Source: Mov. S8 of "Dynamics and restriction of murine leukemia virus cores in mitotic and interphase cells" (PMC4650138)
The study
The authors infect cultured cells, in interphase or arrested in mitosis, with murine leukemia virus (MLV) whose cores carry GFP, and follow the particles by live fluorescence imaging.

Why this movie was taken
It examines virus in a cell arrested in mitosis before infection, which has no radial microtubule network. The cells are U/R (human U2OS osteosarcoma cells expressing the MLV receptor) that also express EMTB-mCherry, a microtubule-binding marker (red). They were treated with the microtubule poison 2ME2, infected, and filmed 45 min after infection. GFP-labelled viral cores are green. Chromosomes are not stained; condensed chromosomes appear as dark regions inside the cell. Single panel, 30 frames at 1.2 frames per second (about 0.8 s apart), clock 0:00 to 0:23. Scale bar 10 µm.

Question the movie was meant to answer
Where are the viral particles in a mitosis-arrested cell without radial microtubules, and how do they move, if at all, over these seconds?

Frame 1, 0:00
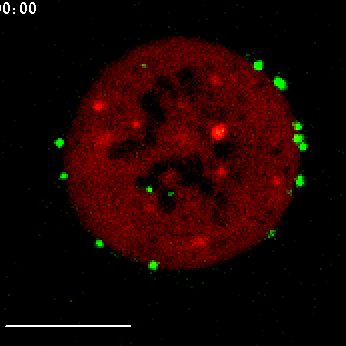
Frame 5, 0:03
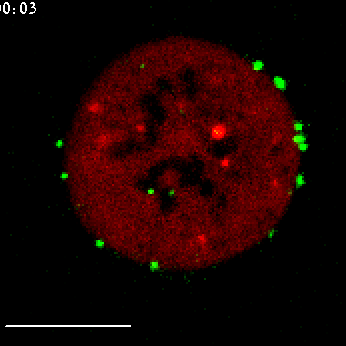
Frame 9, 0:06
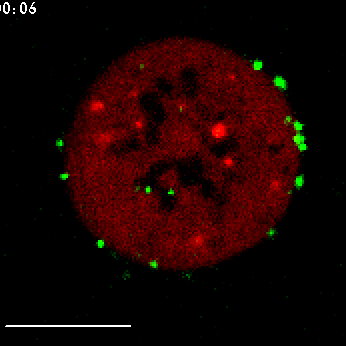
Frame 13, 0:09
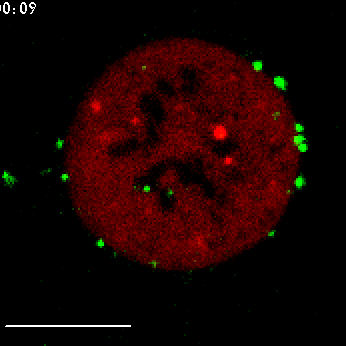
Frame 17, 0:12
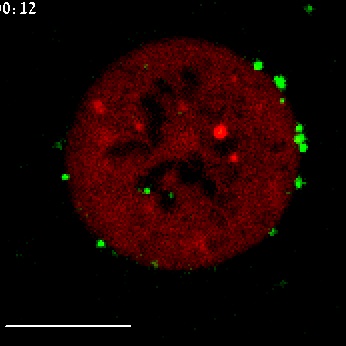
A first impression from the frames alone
The deep pair share a slow reversal along one axis while moving apart along the other. The notes report a common late drift. Read over the whole movie, both cores shift slightly toward the chromosome arc until about 0:08, then both reverse and creep away from it to the end. The largest EMTB focus moves roughly the opposite way between about 0:13 and 0:19, so whole-cell or stage drift does not explain it. The separation of the two cores also grows from about 1.7 to about 2.1 µm by my reading, so they are not on one rigid body. Inference: each core may be held by its own chromosome piece in a slowly deforming cluster, or both may sit in a local cytoplasmic flow that diverges at the gap. Shared motion plus slow separation is more informative about tethering than near-stillness alone, but shifts of 0.2–0.4 µm are only a few pixels.

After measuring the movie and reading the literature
Docked virus cores drift as the cell's interior shifts
In one mitosis-arrested cell, two mouse leukaemia virus particles make the same slow back-and-forth shift as the chromosomes beside them, and one also moves about a quarter of a micrometre sideways along its chromosome, but the movie cannot show whether they are attached or merely carried.

Whether the two cores are attached to chromosomes cannot be tested in this movie: there is no stained DNA, z-stack or tether mutant, and the check on a second movie was mixed. What can be measured follows; it rests on one cell.

The paper calls these cores immobile and stably docked. Both drift. They ease slightly toward the chromosome arc until about 0:06-0:09 (0.07-0.14 µm, weak), then move away by 0.36-0.38 µm. Their separation grows from 1.72 to 2.06 µm, more than six comparison pairs changed. The cell outline moves at most 0.06 µm, so stage drift is out.

The dark chromosome edges beside the cores drift and turn back too. After removing straight-line trends, the left core still correlates 0.94 with its arm and the right core 0.66 with its stub. Chromosomes across the cell go the opposite way, and rigid rotation explains only half of the motion. The interior is deforming, and 2 of 2 cores move with their side of it.

Several results keep this from proving attachment. The right core follows its neighbour's chromosome almost as well as its own, and the enclosed cytoplasm better. One of 11 surface particles also reverses and nearly matches the chromosome correlation. In the NIH3T3 movie, 3 of 3 docked cores in the upper cell fit DNA better than the other references tried, but a surface particle fits equally well; in the lower cell one of two cores fits worse after DNA motion is removed. Local flow remains a serious rival.

The widening is not mainly two chromosome pieces parting, as first proposed. The right core keeps its sideways place on its stub (0.01±0.03 µm), while the left core shifts 0.22±0.03 µm relative to its arm. Slip, a swivel on a flexible tether, or out-of-plane tilt would look alike. It happened in 1 of 2 cores here and 0 of 3 in the NIH3T3 upper cell over frames 1-18. The right core's fading by half is a reminder that depth is unseen.

Fig. 3B already shows these traces wavering and the left one stepping sideways, without comment. Figs 2, 4, S3 and S4 do not address it. Docking and its dependence on p12 were shown in 2012 (PMC3531515). What remains is small: one measured example in which "immobile" includes slow drift shared with the cell interior and a local excursion of one to two camera pixels.

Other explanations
1. Local cytoplasmic flow carries cores and chromosomes together, no tether needed (about 0.3). For: the red plug fits R best, s10 and the lower EMTB focus share part of the motion, and a surface particle in the NIH3T3 movie tracks DNA as well as docked cores (s3 0.035 µm). Against: both cores stay at dark chromosome edges for 23 s; the free dot m1 in NIH3T3 does not follow DNA (0.108 µm vs raw 0.079). The plug's outline is set by chromosome edges, so this rival is not separable.
2. Whole-cell or stage drift (below 0.03): outline shift at most 0.06 µm, opposite motions inside one cell.
3. Localization noise or blending with the faint satellite beside L (below 0.1 for the whole effect): a joint fit gives the same positions. It may affect late R.
4. Focal change or 3D tilt (about 0.3 as a contributor, not exclusive): R's fading fits; not testable in one plane.
5. Microtubule transport (below 0.03): about 0.03 µm/s, shared with chromosomes, in a cell without a radial array; not directly tested.

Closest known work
PMC3531515 (passages opened) is nearest: MLV complexes motionless on mitotic chromosomes, including with 2ME2 and nocodazole; retention by frame overlap about 70-80% for wild type against 20-30% for a p12 mutant; S(61,65)A shows short, unstable contacts. Same: virus, drug, docking. Different: no sub-pixel tracking with chromosome motion removed in the passages read. Left as new: one measured case of 0.1-0.4 µm excursions, partly shared with chromosomes.
PMC6021111 (passages opened): p12 binds nucleosomes; no such tracking seen.
PMC4650138 (source).
PMC11076292 (search opening only): metaphase actin wave; a possible driver, untested.

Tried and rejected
Rigid rotation: R2 0.51, wrong for the cores. Whole-cell drift. Satellite bias: joint fit unchanged. Green bleed-through: masked, injection recovered. First NIH3T3 tracking lost particles, replaced by guided tracking.
My earlier claim that NIH3T3 docked cores prove a specific ride on chromosomes: weakened. Over frames 1-18 c1-c3 leave 0.044, 0.037, 0.064 µm against DNA, but surface particles s3 and s1 leave 0.035 and 0.059. In the lower cell d1 gets worse (0.037 to 0.051) and d2 improves slightly (0.075 to 0.064). Over all frames c1 leaves 0.159 and surface s2 0.162, with the cell moving as a whole.
High raw six-bin correlations (0.96-0.97) overstate the match: raw y correlations reach 0.89 for surface particle s6, and fall to -0.03 when detrended. MOESM11 unusable. Searches on driving forces gave no direct match.

